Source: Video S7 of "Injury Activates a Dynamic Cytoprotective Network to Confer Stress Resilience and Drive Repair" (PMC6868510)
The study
The authors wound the epithelium of living Drosophila embryos with a laser, film the repair, and use reporters and genetic manipulation to study how the tissue copes with stress such as reactive oxygen species.

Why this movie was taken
To follow signalling through the JNK pathway in the epithelium after wounding. The embryo is otherwise a control, with no knockdown. Green is tre-GFP, a transgenic reporter of JNK activity. Magenta is Moesin-mCherry, an actin-binding marker driven by da-Gal4, which labels the epithelium. The ventral epithelium is filmed, in a single panel. Frames are 2 min apart; the printed clock runs from 4 to 160 min, presumably counted from wounding (not stated for this video). Scale bar 10 µm according to the video legend (the related figure panel gives 15 µm). The wound is not marked in the frames.

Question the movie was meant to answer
Does JNK reporter signal change in the epithelium after a laser wound and, if so, when and where?

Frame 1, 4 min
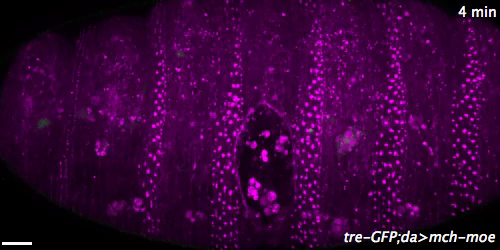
The ventral epidermis of this embryo is a single sheet of cells sealing the body. Segmental rows of cells build actin-rich protrusions that will become denticles, and Moesin-mCherry, which binds F-actin, picks them out as belts of bright puncta. The smooth cells between belts carry weaker label. After a breach, such epithelia typically assemble a contractile actomyosin cable at the cut edge, extend protrusions and draw the hole shut.

The experiment asks whether these cells also activate JNK. JNK phosphorylates AP-1 transcription factors, which bind the TRE sites driving GFP. Because GFP must be transcribed, translated and matured, the reporter will lag behind kinase activation, and stable GFP may outlast it.

At 4 min the sheet is open: an oval gap between two denticle belts, almost certainly the laser wound, lacks epithelial signal. A thin Moesin line runs along parts of its margin, consistent with early actin accumulation. The rounded, labelled bodies inside are probably hemocytes or damaged cells, since da-Gal4 drives broadly; similar clusters lie elsewhere. Wound-edge cells show no detectable tre-GFP, and only a few faint patches appear away from the wound. This is effectively the baseline, too early for a wound-induced reporter to show, so it cannot exclude JNK already being active.

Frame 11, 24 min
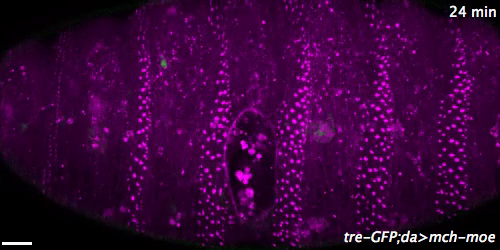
The epidermal cells around the wound are organising their cut edge for closure. The Moesin line, which already lined much of the margin at 4 min, is more even by 24 min, as expected if F-actin is gathering into a cable anchored at the junctions between leading-edge cells. Myosin is not labelled, so contraction is inferred. The hole is only about a seventh shorter and narrower, so the cable is probably still building tension against the pull of the surrounding sheet.

Inside, the rounded bodies shift and regroup but do not spread over the gap. They could be hemocytes handling debris or passively moving cell remnants.

The first tre-GFP is just emerging. By 22–24 min cells at the wound end nearest the embryo's flank, and along the lower part of one side, rise above the level of distant epidermis, and a small patch beyond the adjoining denticle belt appears equally early. So JNK was probably active within minutes of injury, given the time needed to make and mature GFP. The compact spot more than a segment away also brightens, but its isolation argues against a wound response.

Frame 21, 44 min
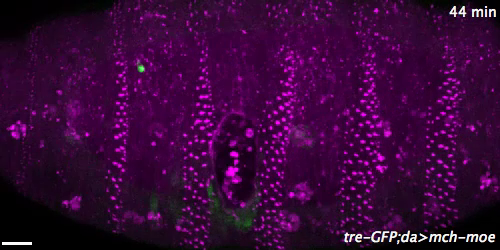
Epidermal cells beside the wound are now clearly producing tre-GFP, so the JNK-driven transcription that was only just detectable at 22–24 min has become a local response. Signal builds steadily to 44 min in a U of cells around the flank end and the adjoining lower sides of the wound, stronger on one side early on.

The response is uneven: the opposite end remains dark despite its clear Moesin rim. Local damage signals, such as reactive oxygen species, or mechanical strain might differ around the wound, but the tissue's curvature could also affect detection. Beyond the neighbouring denticle belt the small early patch strengthens and a second one joins it. These cells lit up about when the wound edge did, which fits a signal that reaches several cell rows quickly better than a slow relay from cell to cell.

Meanwhile the rimmed hole shortens and narrows by about a tenth, consistent with cable contraction, so closure proceeds alongside reporter accumulation. The distant compact spot also brightens strongly; it may be an unrelated stressed or dying cell.

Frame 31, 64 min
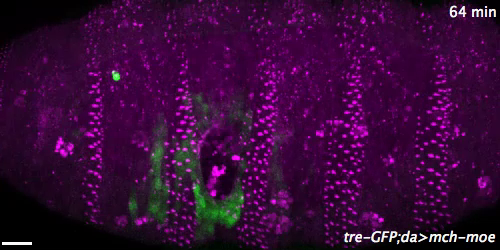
JNK-driven transcription now extends around the wound and several cell rows beyond it. The strongest tre-GFP still lies in cells at the flank end, where it keeps climbing. Cells at the opposite end, dark at 44 min, show faint signal by about 54 min and clear but weaker signal by 64 min, so they were late or weak responders rather than unresponsive. Reporter also builds within the adjoining denticle belt and in a strip of cells beyond it, while the other side responds only faintly.

This pattern suggests a graded, asymmetric tissue response, perhaps to diffusible damage signals or strain. In larval puncture wounds, JNK reporters form a roughly symmetrical gradient three to seven cells wide [PMC479041]. The delay need not mean a cell-to-cell relay, because weakly activated cells would simply cross the detection threshold later.

Closure speeds up: the rim draws in from both ends and the hole becomes nearly a third shorter. At the end away from the flank, hazy Moesin-labelled material also occupies the gap from about 58 min. This could be advancing epidermis or hemocytes beneath it. The Moesin rim persists along one side, so repair and JNK output overlap.

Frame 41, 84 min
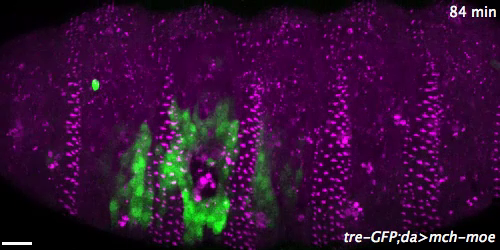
JNK-driven reporter output is rising throughout the responding epidermis, and the cells that lagged are catching up. tre-GFP climbs steadily from 64 to 84 min. Cells around the end away from the flank now form, with the still-brightest flank end, an almost complete collar about the wound, so the early asymmetry was partly one of timing or rate.

Distance alone does not explain the pattern. The belt on the weaker side stays largely dark while smooth cells just beyond it brighten, and a faint patch appears farther out from about 66–68 min. On the other side, the flankward part of the belt is dimmer than the strip beyond. Denticle-forming cells may be less competent to activate JNK or express this reporter. Continued GFP gain shows that synthesis outpaces loss, not that kinase activity is still rising.

Meanwhile the opening shortens by nearly 40% and narrows, with both ends advancing. The hazy Moesin-labelled material at the end away from the flank now merges with the collar, favouring advancing epidermis, although hemocytes beneath remain possible. Within it, a small GFP-positive body becomes visible from about 72 min.

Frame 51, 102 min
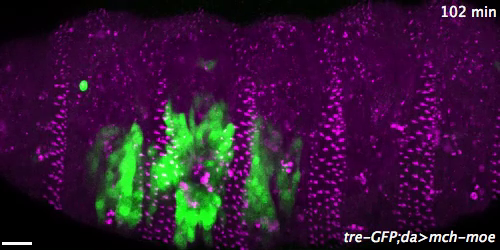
The epidermis has almost sealed the wound while JNK-driven reporter output keeps rising around it. From 84 to 102 min the gap roughly halves in length, now mostly because tre-GFP-positive tissue advances from the flank end, with smaller gains from the other end and the sides, leaving a small core of Moesin-labelled bodies. The reporter-positive tissue in the former gap strengthens the case for advancing epidermis, though a complete seal is not shown. A chain of labelled bodies that had lain along one side of the gap breaks at about 94–98 min, and its flankward half, with its streak-like link, ends up overlapping the advancing flank-end cells; these may be hemocytes or debris being covered or pushed aside.

JNK output now reaches smooth cells in both neighbouring segments. Weak outer cells brighten, and the patch farther out on the weaker side becomes distinct, while much of the intervening belt stays dark. This supports cell-type differences in competence or reporter expression over a purely distance-based gradient. Rising GFP means continued production or maturation, so near-closure has not yet visibly ended the response; GFP persistence would hide an early JNK shutdown.

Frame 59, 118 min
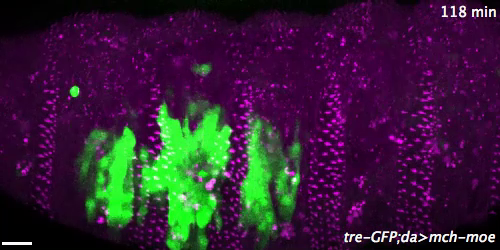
The epidermis has largely covered the wound while JNK-driven GFP keeps accumulating. Reporter-positive tissue from the flank end and opposite end now meets along the side facing the strongly responding belt, and the dark core between them fills in from about 108 min. A small, mottled centre remains, so I would call this near-closure rather than a proven seal.

The Moesin-labelled bodies there thin out. Some at the flank end become overlaid by tre-GFP, while one cluster persists at the side. They may be covered by epidermis, cleared by hemocytes or engulfed by neighbours. The compact GFP-positive body seen since about 72 min brightens and stands out inside the core as the gap closes around it; it could be a JNK-active cell, a displaced fragment or a phagocyte carrying GFP.

Both neighbouring segments brighten, but the response gains intensity more than territory, and much of the weaker-side belt stays dark. The collar is probably near detector saturation, so the clearest continuing gain is in dimmer outer cells. Reporter output therefore outlasts most of the closure, though GFP stability prevents timing JNK shutdown.

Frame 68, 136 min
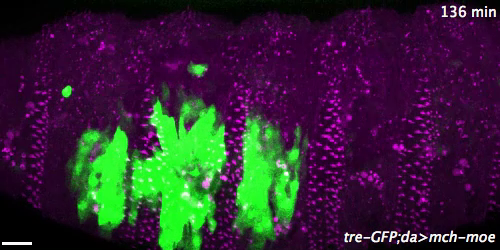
The epidermis keeps adding JNK-reporter GFP in a territory that is now almost fixed, while the wound centre consolidates. From 118 to 136 min the gain is mostly infilling: dim cells in both neighbouring segments brighten, and a separate cell or cell group beyond the end away from the flank strengthens. The saturated collar can no longer report a rise or fall.

In the belt on the strongly responding side, cells level with the wound are bright, yet those flankward and a narrow column bordering the next strip remain dim. This tempers my cell-type explanation: denticle cells can respond, so position probably combines with competence. Sharp borders suggest GFP stays within the cells making it. Moesin-rich denticle precursors persist in bright cells, so JNK output has not visibly dismantled these actin structures.

The mottled core shrinks by a third to a half as reporter-positive tissue fills it, but its GFP-positive body and adjacent Moesin cluster remain, leaving complete sealing unproven. Continued GFP accumulation after near-closure fits prolonged signalling, or slow production and maturation after an earlier pulse.

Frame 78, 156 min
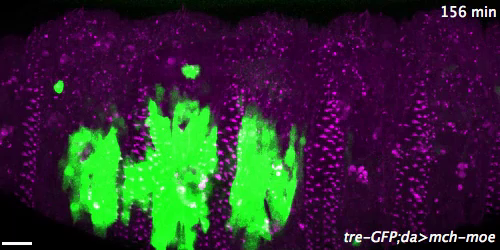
The epidermis is still accumulating JNK-reporter GFP two hours after the first visible rise, but it recruits almost no new territory. From 136 to 156 min the dim outer cells of both neighbouring segments brighten gradually and become nearly as bright as the collar, while faint cells just beyond the end away from the flank gain a little. One exception lies a segment farther out on the weaker side, where a slender cell or two beyond the next denticle belt brighten faintly. Most of this looks like slow responders catching up rather than a signal still advancing, though GFP persistence cannot separate ongoing JNK activity from an earlier pulse.

Most of the weaker-side belt stays dark among bright neighbours, which favours cell-to-cell variation in competence or reporter expression. One gap in the strongly responding side's outer segment also persists, but it holds Moesin-labelled material and may be a different cell lying there.

The wound core keeps filling: its dim area falls by more than half as GFP closes around the central body. Reporter brightening alone could contribute, and the Moesin cluster persists, so a complete seal remains unproven. The distant compact spot shifts only with the surrounding tissue, so it gives no sign of independent migration.

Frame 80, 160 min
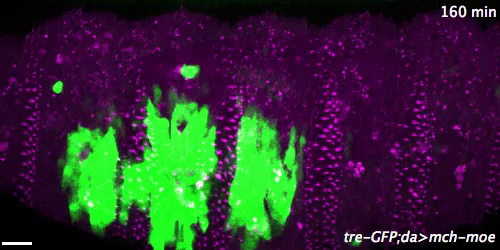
The epidermis ends the movie in a stable state: over these four minutes JNK-reporter GFP neither spreads into new cells nor visibly fades. The same cells remain dark, including the gap in the outer segment and most of the weaker-side belt. At the wound core the mottled patch looks more filled and the Moesin-rich cluster beside it overlaps more with GFP, but these changes are too small to prove a final seal.

Taken together, tre-GFP does rise after wounding, locally and with a delay: just detectably near the wound by 22–24 min, then in both neighbouring segments, and it stays high after near-closure. Segments farther away remain almost dark apart from a faint slender cell or two beyond the next belt, an internal control against a general developmental rise. JNK activity probably begins before the GFP appears, but saturation and GFP stability hide when it ends. Such lasting transcription could support repair or stress protection after the actin-driven closure; this movie shows the timing, not the function.

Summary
The ventral epidermis repairs a breach while activating a slower transcriptional response. At 4 min the wound between two denticle belts is open, with Moesin-mCherry along much of its edge. By 24 min the leading-edge cells have a more even actin rim, consistent with a contractile cable, although myosin and tension were not imaged. The gap shrinks slowly at first (about a quarter shorter by 44 min), then faster from both ends, and is nearly closed by about 102 min. A mottled core keeps filling to 160 min, so a complete seal is unproven.

JNK acts through AP-1 at TRE sites, so GFP reports its output after a delay for synthesis and maturation. Signal is just detectable near the wound, and in a small patch beyond one adjoining belt, by 22–24 min and is clear at the flank end by 44 min. It surrounds the wound by 84 min and fills parts of both neighbouring segments by 102 min. Cells then mostly brighten within a nearly fixed territory. Actin assembly therefore precedes visible reporter output, which outlasts most of the closure.

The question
Yes: JNK reporter signal rises after wounding, locally and with a delay. Wound-edge cells are dark at 4 min, first rise above background at the flank end by 22–24 min, brighten clearly by 44 min, and form a near-complete collar by 84 min. The frames at 102 and 136 min show the response in both neighbouring segments, and at 160 min it remains high. More distant segments stay almost dark, with only a faint slender cell or two beyond the next belt late on, which argues against a general developmental rise.

The movie answers whether and where clearly, but when only partly. Reporter delay hides JNK onset, while GFP stability and saturation hide its end. It has no unwounded embryo and does not test what JNK does.

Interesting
1. Much of one flanking denticle belt stays dark at 102–160 min although smooth cells beyond it respond; the opposite belt responds at wound level. Larval puncture wounds instead show a roughly symmetrical JNK-reporter gradient [PMC479041]. Competence may depend on segmental cell identity as well as distance. The pattern is clear, the cause uncertain. Wounds at different positions, with segment-polarity markers and phospho-JNK staining, would test this.

2. The flank end responds about half an hour before the opposite end, yet a patch beyond the adjoining belt lights up as early as the flank end. Local damage signals or strain could differ, but curvature could bias detection; a slow relay from the wound edge fits poorly. I am moderately confident in the timing, less in the cause. Rotated embryos, a constitutive GFP control, and ROS imaging or laser-cut recoil around the rim would separate these.

3. Denticle precursors change from round Moesin puncta at 4 min to elongated, aligned structures, mostly by about 80 min and little thereafter. In other embryos predenticles likewise turn from unpolarised blobs into polarised structures between stages 14 and 15 [PMC4890672]. Differentiation therefore probably proceeds while JNK output builds, including in some reporter-positive cells, though embryo rotation could alter their appearance. Comparing denticle shape in unwounded and JNK-blocked wounded embryos, with unsaturated imaging, would test this.

